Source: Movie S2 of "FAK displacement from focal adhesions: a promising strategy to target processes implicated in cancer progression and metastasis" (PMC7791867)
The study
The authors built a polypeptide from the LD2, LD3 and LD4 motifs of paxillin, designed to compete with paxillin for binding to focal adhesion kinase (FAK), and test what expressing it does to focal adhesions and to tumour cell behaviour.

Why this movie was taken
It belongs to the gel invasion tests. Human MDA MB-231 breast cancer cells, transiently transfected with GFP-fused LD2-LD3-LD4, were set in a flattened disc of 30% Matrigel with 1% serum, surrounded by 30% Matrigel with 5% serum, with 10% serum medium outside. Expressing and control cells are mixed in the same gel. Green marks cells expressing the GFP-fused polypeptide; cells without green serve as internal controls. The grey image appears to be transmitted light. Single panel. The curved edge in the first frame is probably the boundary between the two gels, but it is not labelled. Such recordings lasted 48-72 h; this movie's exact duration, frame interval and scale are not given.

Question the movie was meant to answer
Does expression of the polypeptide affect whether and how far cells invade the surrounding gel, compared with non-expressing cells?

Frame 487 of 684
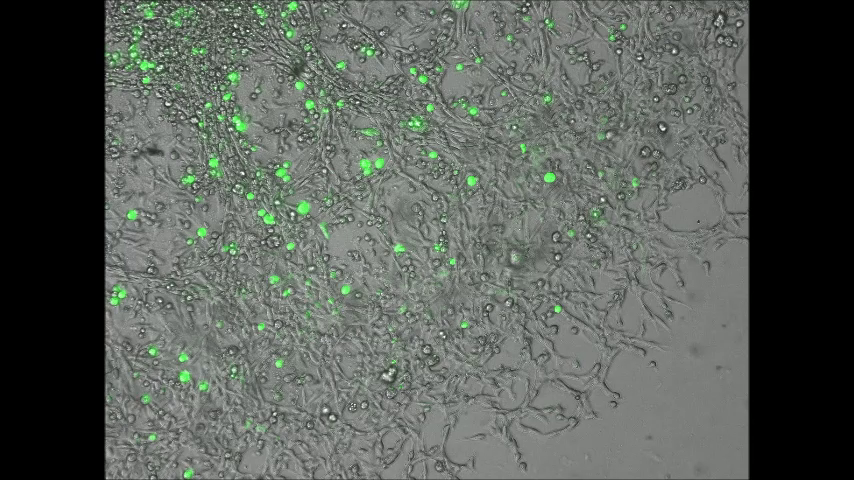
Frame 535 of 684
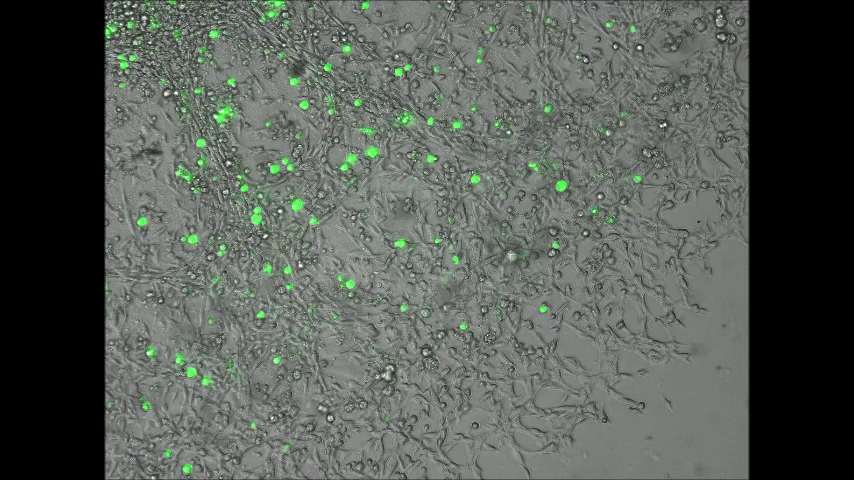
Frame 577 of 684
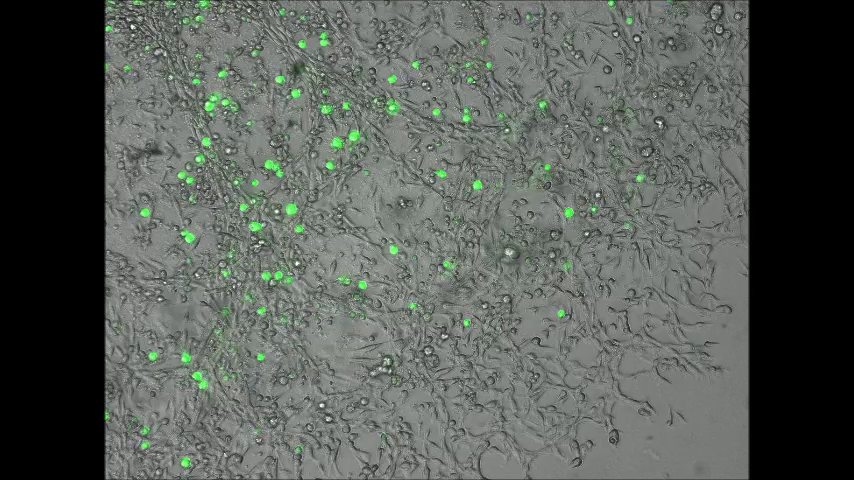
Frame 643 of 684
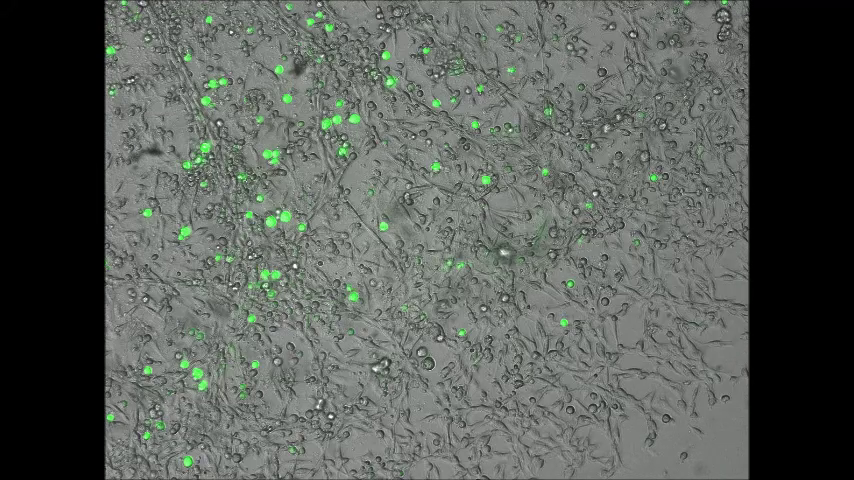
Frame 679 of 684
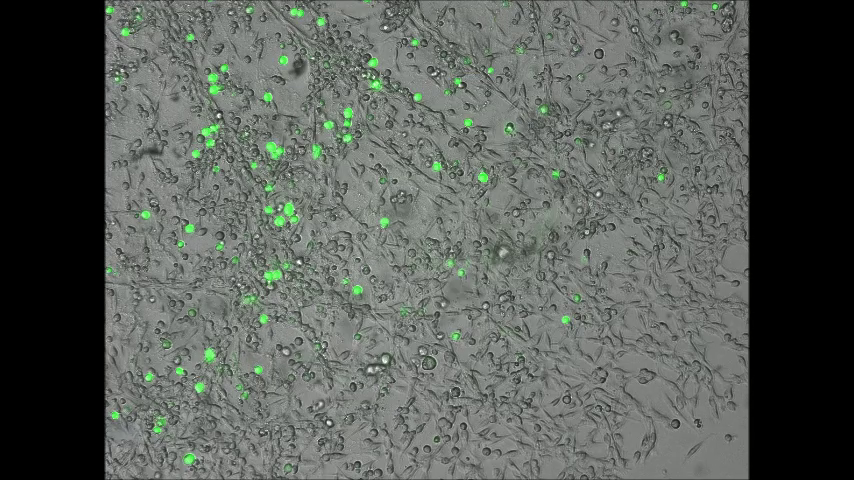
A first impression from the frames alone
Front loops and interior bundles come apart in the same late window, while many GFP-free cells round up. Seen: parallel bundles are prominent beside the clearing from about 427 to 577. By 643-679 they are thin or broken, and many round GFP-free cells lie among them. Over the same window the looped chains at the front become short separate spindles, and several tip cells are round. Inference: two distant regions losing collective order together points to a culture-wide change, such as matrix softening or degradation, medium depletion, falling contractility, light damage or a mesenchymal-to-rounded switch. It is less easily explained by local steering. It also weakens late roundness as a readout of the polypeptide.

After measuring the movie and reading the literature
Late rounding of control cells without strand collapse
Late in this single gel-invasion movie more breast cancer cells without the green label look round, strongly in the original disc and more weakly at the invading front, but the cell strands do not collapse together, and the cause is untested.

What failed or could not be tested comes first. The first reader saw front strands and disc bundles break up together while control cells rounded. The shared break-up is not supported, and no movie-based test can reach its proposed causes: there is no death dye, matrix signal, mitotic marker or z-stack, and no second gel recording.

The rounding itself is present. Each real time point spans about six frames, the stage is steady, and brightness steps end by frame 493. Detected round bodies without GFP rise in the disc from 19.6 to 45.7 per frame between frames 535-577 and 643-680. In a blind audit by one viewer, 7 of 20 early and 15 of 20 late disc detections were truly round; at the front 4 of 20 and 8 of 20. Five of the 20 early front detections were empty gel, which had made my first front estimate look flat. With those removed, the front rises from 14.7 to 22.3 per occupied area. So rounding rises in 2 of 2 regions, more strongly in the disc, in one field of one movie.

Several results limit this. GFP-bright cells, round throughout and steady in number, are recovered by the detector far more often late (1-4% to 14%), so visibility inflates the trend. Front detections become less persistent: 44% of 110 stay linked over three steps early, 23% of 94 late. In the disc, 4 cells followed by eye stayed round for about 1.3-1.9 h; I did not see a spindle turn into a stable round cell.

Order dips in four of five patches and is flat in one, with all values far above the shuffled control. One visible bundle rises from 0.12 to 0.54 as it forms and falls only to 0.41; a second strip falls from 0.50 to between 0.30 and 0.39. The first bundle is thinner but present at the end. Front line strength fell mostly before frame 440, and the single loop I followed survives from 577 to 667.

The best reading is a gradual, real but partly inflated rise in round unlabelled cells, with strands loosening rather than collapsing. The cause is inferred: this cell line is reported to switch between round and spindle shapes within hours in a similar gel (PMC4221723), and an ageing, dispersing culture may shift the balance. Stress remains possible. The paper plots invasion fractions only, and Fig. S3 shows migration and FAK displacement. The reader's caution holds for this movie: late roundness alone is a poor sign of polypeptide expression.

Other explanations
1) Mostly visibility: pile thinning or slow focus change, plus dispersal of already round cells. For: GFP control, dispersing dense pile. Against: audit and corrected front rise; no brightness step after 493. About 0.2.
2) One culture-wide stress (depletion, light, matrix degradation). For: counts rise in both regions, breakpoints loosely at 523-571 in 4 of 5 regions. Against: order does not collapse, front linearity fell mostly before 440, left-disc counts level by about 547, many spindles remain. Not distinguishable from ageing here. About 0.12 as the main cause.
3) Mesenchymal-to-amoeboid switch. For: single round cells. Against: the 4 followed by eye hardly move; no blebbing is resolved. About 0.04.
4) Mitotic rounding. For: short-lived front rounding, e.g. frame 613, and low linkage of detections. Against: 4 of 4 followed disc cells stay round over 4 points. About 0.04.
5) Round cells with GFP below threshold, so not true controls: some faint green round cells are visible. Not excluded; may overlap with any of the above.

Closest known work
Nearest: PMC4221723 (opened, passages). MDA-MB-231 in 3D Geltrex interchange round and spindle shapes within hours, and aggregates disperse and reform. Same: line, gel type, shape plasticity. Left as new: only a time trend in one movie, a late rise in round unlabelled cells with alignment largely kept.
PMC11327030 (opened, passages): rounder, bleb-bearing MDA-MB-231 cells in denser collagen; differs in being set by collagen concentration.
PMC6853323 (abstract only): soft collagen fibres favour round, non-invasive MDA-MB-231 cells.
PMC13362414 (abstract only): FAK/Pyk2 in vasculogenic mimicry, not late network loss.

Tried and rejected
First template (threshold 0.6) was badly centred and found almost nothing; rebuilt in a check. My earlier claim that front rounding per area is flat was rejected after the blind audit found empty-gel false hits early. Structure-tensor coherence was not specific to bundles, so line filters with shuffled and visible-bundle controls were added. Following individual spindles into round cells failed. The small left-clearing count showed no trend, about 3-5 throughout. My earlier statement that round cells persist for two hours or more was narrowed to 4 cells over about 1.3-1.9 h.

